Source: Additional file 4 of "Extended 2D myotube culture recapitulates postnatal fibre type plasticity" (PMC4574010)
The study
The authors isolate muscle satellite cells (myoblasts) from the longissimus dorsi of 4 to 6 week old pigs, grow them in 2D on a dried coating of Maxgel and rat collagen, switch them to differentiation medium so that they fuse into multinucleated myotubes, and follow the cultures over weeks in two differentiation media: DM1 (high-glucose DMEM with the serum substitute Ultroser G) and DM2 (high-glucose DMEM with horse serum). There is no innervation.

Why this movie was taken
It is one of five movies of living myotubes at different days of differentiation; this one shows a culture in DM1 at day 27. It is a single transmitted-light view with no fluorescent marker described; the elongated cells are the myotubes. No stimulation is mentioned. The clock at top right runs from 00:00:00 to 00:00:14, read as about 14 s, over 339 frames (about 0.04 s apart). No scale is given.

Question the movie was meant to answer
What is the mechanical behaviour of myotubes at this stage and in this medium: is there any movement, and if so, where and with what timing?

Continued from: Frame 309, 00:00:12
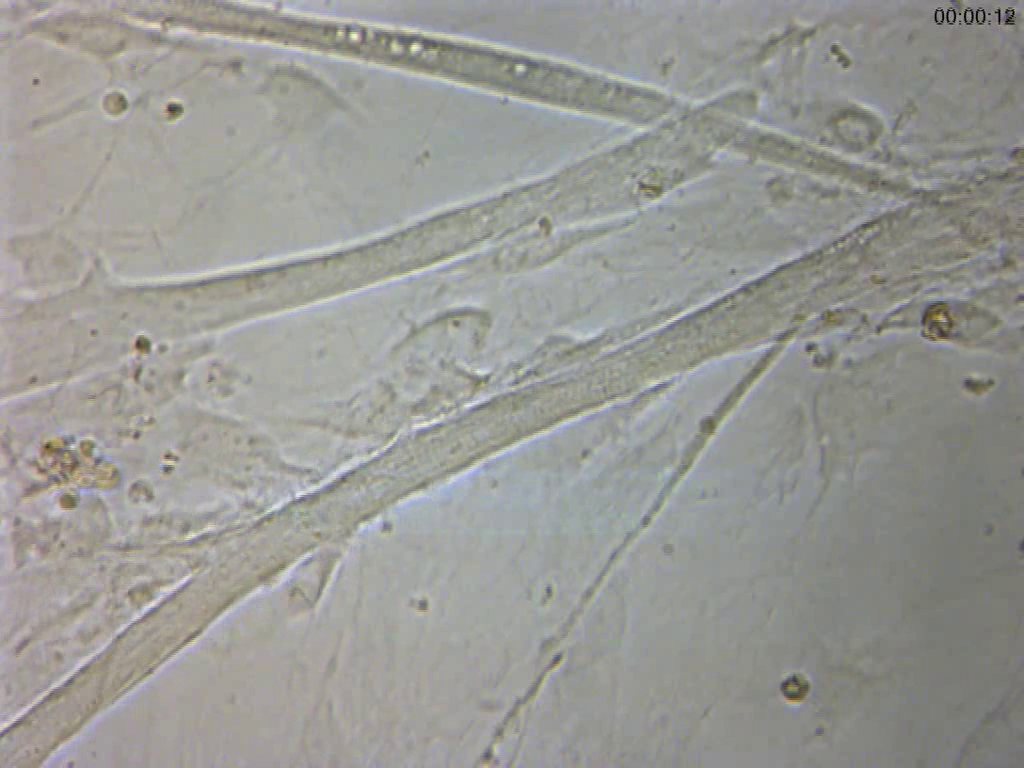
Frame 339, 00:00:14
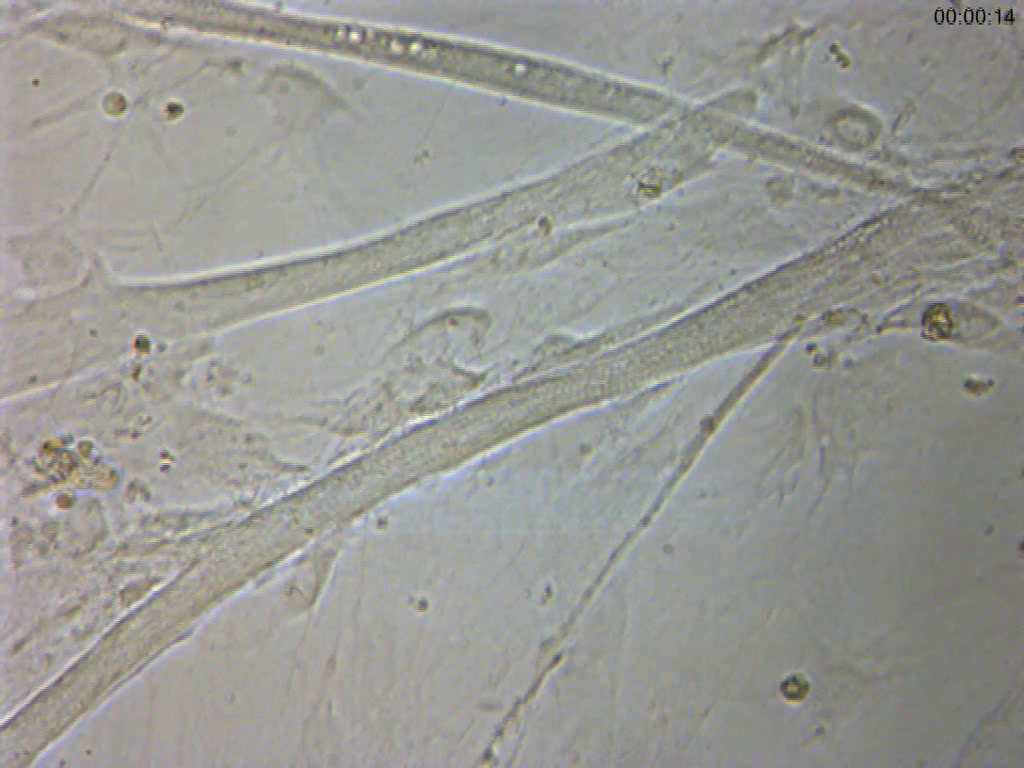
The third myotube nearly completes its fourth relaxation and is at rest, apart from a slight creep, when the movie ends. It slides toward its lower-left end and upper flank and covers most of the remaining distance in roughly the first 0.4 s, as expected if calcium reuptake detaches the remaining cross-bridges and stretched attachments recoil until tension balances. The upper-right end recovers from its small overshoot once more. The upper-edge kink smooths out, the flat cell's tip and flank debris return, and the triangular process swings back about its nearly fixed tip, so these attachments have survived four loads.

Over about 14 s, this one syncytium contracted and relaxed almost completely four times, every 3.6 to 4.0 s, without innervation. That near-regularity probably reflects an intrinsic pacemaker-like process, but without electrical or calcium recording, membrane and store-driven origins cannot be separated. The other two myotubes never visibly contracted on their own. They may lack spontaneous triggering or mature contractile machinery, or cycle too slowly for this recording; stimulating them would help distinguish these.

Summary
At day 27 in DM1, one of three broad pig myotubes, the syncytium running beside the flat cells, contracts and relaxes four times in about 14 s without innervation or stated stimulation. Pulls begin at about 0.8, 4.5, 8.5 and 12.1 s. Each is complete within about a fifth of a second, holds for about a quarter second, and is half released about 0.6 s after the full pull. Each time, its middle and lower-left lengths shift toward a better-anchored upper-right end and sideways, and its gentle bow straightens, but its visible length shortens by only about 3%. The upper-right end lets go first and slips slightly past its rest position while the remainder is still sliding back. A long pause with very slow creep follows, and each rest restores nearly the same position.

Fine transverse bands, probably aligned sarcomeres, suggest organised myofibrils. Calcium release probably switches on cross-bridges, and reuptake by the sarcoplasmic reticulum lets them detach, so stretched attachments recoil; neither calcium nor voltage was recorded. Adhering flat cells, debris and a triangular process move with the myotube, while particles on open substrate stay put. The uppermost myotube stays still except for a slight tug at the end converging on the third, and the second is only nudged.

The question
Yes, there is movement: brief, repeated contractions of one myotube, with passive displacement of whatever adheres to it. Displacement is greatest along its lower-left and middle lengths, but this does not mean that they contract most, because shortening is spread along the cell and adds up away from the anchored end. The intervals between onsets are about 3.6, 4.0 and 3.6 s, and the resting frames at 4, 8, 10 and 14 show almost full return.

For this culture the movie answers clearly where and when movement occurs. It answers only partly for the stage and medium: one field, three myotubes and four cycles cannot give the proportion of active cells, long-term regularity or the effect of DM1. Absolute shortening and force cannot be measured without a scale or substrate calibration.

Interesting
1. Near-regular timing in one cell suggests an intrinsic pacemaker-like process, from membrane depolarisation or calcium-store cycling. Rat myotubes cultured without neurons do contract with spontaneous action potentials [PMC5095645], which makes a membrane trigger plausible here. I am moderately confident of the rhythm and unsure of its origin. Longer recordings with calcium and voltage imaging could test it, adding tetrodotoxin to block sodium channels or ryanodine-receptor blockers for store release.

2. Neighbours do not respond, even when dragged. Elsewhere, cultured myotubes often fire together, possibly through incomplete fusion [PMC5095645], and dense cultures synchronise by about a month [PMC6190753]. Here the electrical activity may be private, or the neighbours may be inexcitable or lack mature contractile machinery. I am confident they did not visibly contract, not of why. Electrical stimulation, caffeine and sarcomere immunostaining would separate these.

3. Relaxation is uneven in all four cycles: the upper-right end returns in roughly half the time of the lower-left length and overshoots slightly. Active force may fade earlier there, or the attachments may be stiffer. I am confident of the order, unsure of the cause. Calcium imaging along the cell with traction-force microscopy would separate these.

4. The triangular process narrows under load about a nearly fixed tip and recovers after each pull, and the upper edge kinks in every cycle. Discrete adhesions may steer force and store elastic energy. I am fairly confident of the anchoring, less so of adhesion causing the kink. Vinculin or integrin labelling, then laser cutting of the process, would test this.

